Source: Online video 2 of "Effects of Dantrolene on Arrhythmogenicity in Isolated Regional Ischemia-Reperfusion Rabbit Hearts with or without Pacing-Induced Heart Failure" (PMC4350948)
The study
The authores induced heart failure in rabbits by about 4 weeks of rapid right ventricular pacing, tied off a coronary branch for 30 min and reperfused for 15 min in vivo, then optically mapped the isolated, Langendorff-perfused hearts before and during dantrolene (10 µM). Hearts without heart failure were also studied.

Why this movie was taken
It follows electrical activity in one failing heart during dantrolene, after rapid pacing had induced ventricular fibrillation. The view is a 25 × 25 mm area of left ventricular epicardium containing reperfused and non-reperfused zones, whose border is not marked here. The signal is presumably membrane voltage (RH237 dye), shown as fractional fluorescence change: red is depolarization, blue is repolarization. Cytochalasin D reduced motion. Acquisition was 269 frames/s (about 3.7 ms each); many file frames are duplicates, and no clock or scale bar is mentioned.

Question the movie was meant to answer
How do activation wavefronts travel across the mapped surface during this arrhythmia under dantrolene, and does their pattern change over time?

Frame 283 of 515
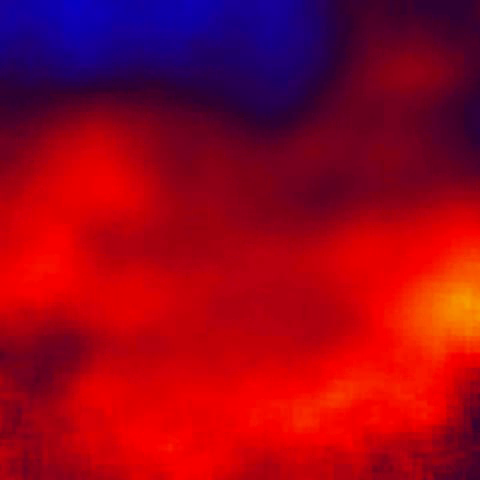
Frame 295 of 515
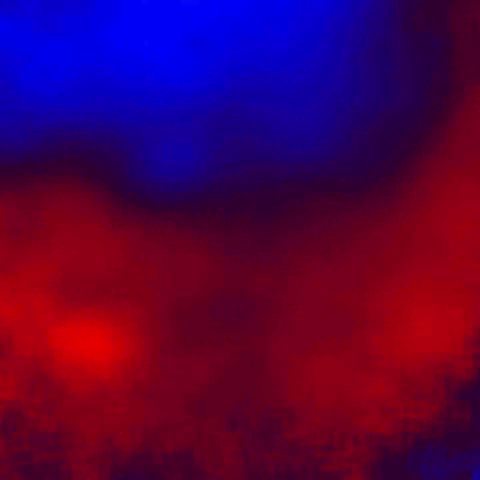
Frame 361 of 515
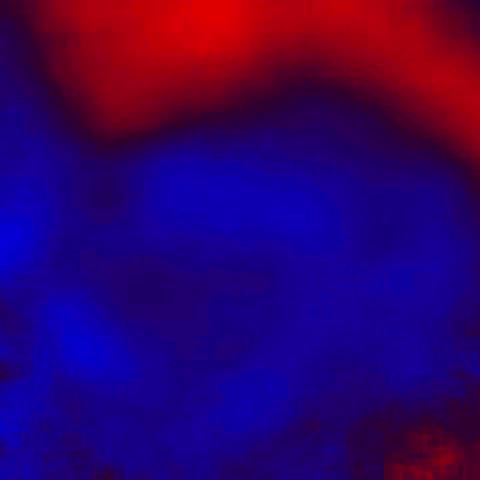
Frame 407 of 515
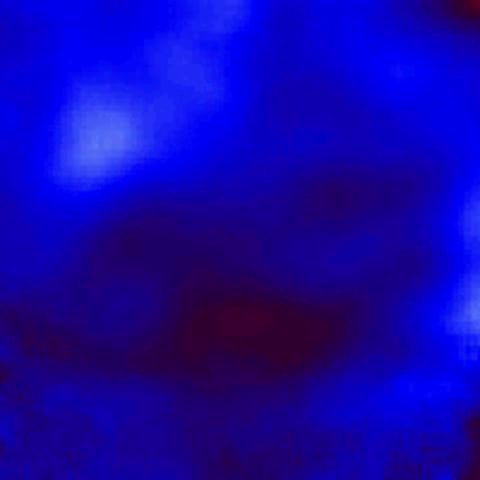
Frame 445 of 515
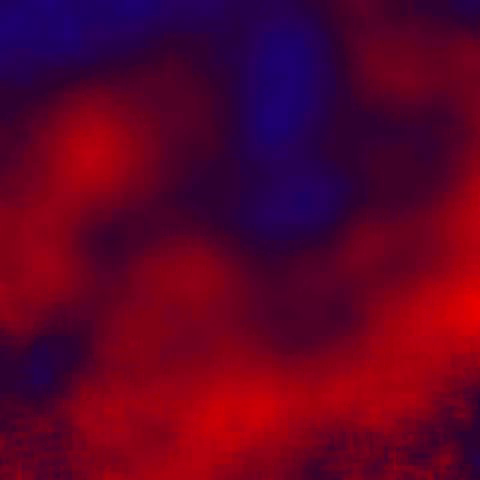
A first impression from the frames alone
A small patch lags on alternate beats, out of phase with the opposite flank: possible discordant alternans or conduction alternans. Seen: the patch lags at 283, is a strong isolated depolarized focus at 294-309, and is a sharply rounded unexcited hole at 382. It is faintly depolarized at 412 and lies in or beside late depolarized tissue at 515. On the intervening beats it activates with its neighbours (338) and is among the earlier tissue to recover (353, 445). When it is late, the right edge is deeply repolarized (309, 412, 515). When it is early, the right side still holds depolarization (353, 445-456). The left-right recovery gradient therefore appears to flip each beat. Known: spatially discordant alternans steepens repolarization gradients and can promote wavebreak. Inference: slow or intermittent conduction into a structurally abnormal or incompletely recovered patch may set the alternation. The notes saw a single beat-to-beat delay, but the longer record suggests a recurring site.

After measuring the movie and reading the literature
One heart spot alternates, but perhaps only optically
In one failing rabbit heart, a spot about 3 mm wide gives beat-to-beat uneven signals in both recordings of that heart, but the proposed steady every-other-beat see-saw with the opposite edge was not confirmed during the tachycardia, and an optical defect remains nearly as likely as a tissue cause.

The proposed pattern did not pass its main tests during the tachycardia. Over six activations the patch's delay relative to a ring of nearby tissue varies by about one camera frame or less beyond zero, and its duration is 33, 34 and 37 ms on three successive beats. At the last frame, patch and ring are equal (91 v. 89). Only two of five tachycardia beats, the first and third, are clearly abnormal there.

What is visible is real in the image. On the first beat a spot about 3 mm wide starts with its neighbours, reaches half their level, rises again while they recover, and fades in place. On the third it is a hole. Trough levels at patch and right edge move in opposite directions in four of four changes, but part of this comes from waves taking different routes: the right edge leads the patch by 19 ms on the third beat and follows by 14 ms on the first.

The place recurs. In both movies of this heart the strongest local contrast lies within about two pixels of the same site. In the earlier movie patch peaks reverse direction six of six times, opposite to the right edge in six of seven changes. However, the ring does the same, so the alternation is regional and the patch exaggerates it. Power at half the local rate is high over whole recordings (5.4 and 1.2, medians near 0.1), but it fades after frame 320, and small peaks occur on many beats, so I do not claim 2:1 block.

Tissue or optics? I put an uneven-responding tissue site at about 45% and an optical defect at about 40%. The other heart has a fixed round spot of the same apparent size, also near half rate. Each pixel is divided by its own mean light, which can exaggerate dim or moving points. Figure 3(a) shows a round off-scale hole about 1.5 mm from this site in a heart of nearly identical outline, at baseline. That supports a persistent local peculiarity, but not its cause.

The paper already reports paced discordant alternans in this heart, with sign changes near this corner; it does not mention the patch or analyse tachycardia. Alternans beside blocked tissue and opposite-phase islands are known. What is left is one site in one heart, two movies, cause untested: a modest new case of a known kind.

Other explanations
1. Optical or processing defect, about 40%. FOR: the other heart has a fixed spot of the same apparent size (about 7 mm2), also near half rate (4.7 v. 10 Hz), with wrapped colour; pixels are divided by their own mean light. Figure 3(a), baseline, 150 ms, one of two beats, has a round white off-scale hole about 2.5 mm wide at roughly (22,80) in a heart of nearly identical outline, some 1.5 mm from the patch (that it is the same heart is my inference). AGAINST: normal noise, normal upstrokes on several beats, no colour wrap at the patch. Figure 3(a)'s hole could equally be a real failed activation. Undecided without raw fluorescence and motion tracking.

2. Sustained spatially discordant APD alternans in VT, about 10%. FOR: trough levels, 4 of 4 changes opposed; paced SDA maps in Figure 5(c),(e). AGAINST: no alternating duration or delay; 2 of 5 abnormal patch beats; wandering wave timing.

3. Changing route and short cycles alone, about 5%: explains much of the right edge, not a fixed small spot.

A triggered focus is unlikely: the late bright spot shrinks in place and the next wave comes from the top.

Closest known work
Nearest: PMC4350948 (opened), the same heart with paced SDA and nodal lines in this zone. Left as new: only an uneven-beat spot, seen in 1 heart, continuing into VT.
PMC4357036 (passages opened): ischemic rabbit heart; strong alternans tied to 2:1 block, with electrotonic discordant alternans around it. Differs: regional ischemia; true 2:1 is not shown here.
PMC4829862 (passages opened): opposite-phase alternans islands in fibrotic rat monolayers and models. Differs: culture and model.
PMC3390356 (passages opened): cycle-length oscillation can transiently induce discordant alternans. Differs: paced.
PMC8473906 (passages opened): HF plus IR rabbit hearts, paced SDA, nodal line at the IR border. Differs: hypothermia, paced.
Searches in checks showed no matching fixed island; titles and abstracts of open papers only.

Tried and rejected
- Delay alternans: within about one camera frame.
- APD alternans at the patch: 33, 34, 37 ms on B2-B4.
- B5 as a patch-specific late beat: patch 91, ring 89.
- My own first reading of 2:1 block: rejected as shown; patch peaks 8-10 v. 10 and 4-8 v. 8 at the top.
- Patch-specific antiphase in movie 1: the ring does the same, 6 of 7.
- Steady half-rate rhythm: lost after frame 320 (11.0 Hz).
- Simple antiphase correlation: -0.11, +0.18 (VT), -0.15 (movie 1).
- Trough nodal-line map: 27% of well-segmented pixels zigzag, and troughs depend on the next interval; its segmentation failed at the patch.
- Positive control: the contrast and half-rate measures recover the obvious spot in movies 3-4.

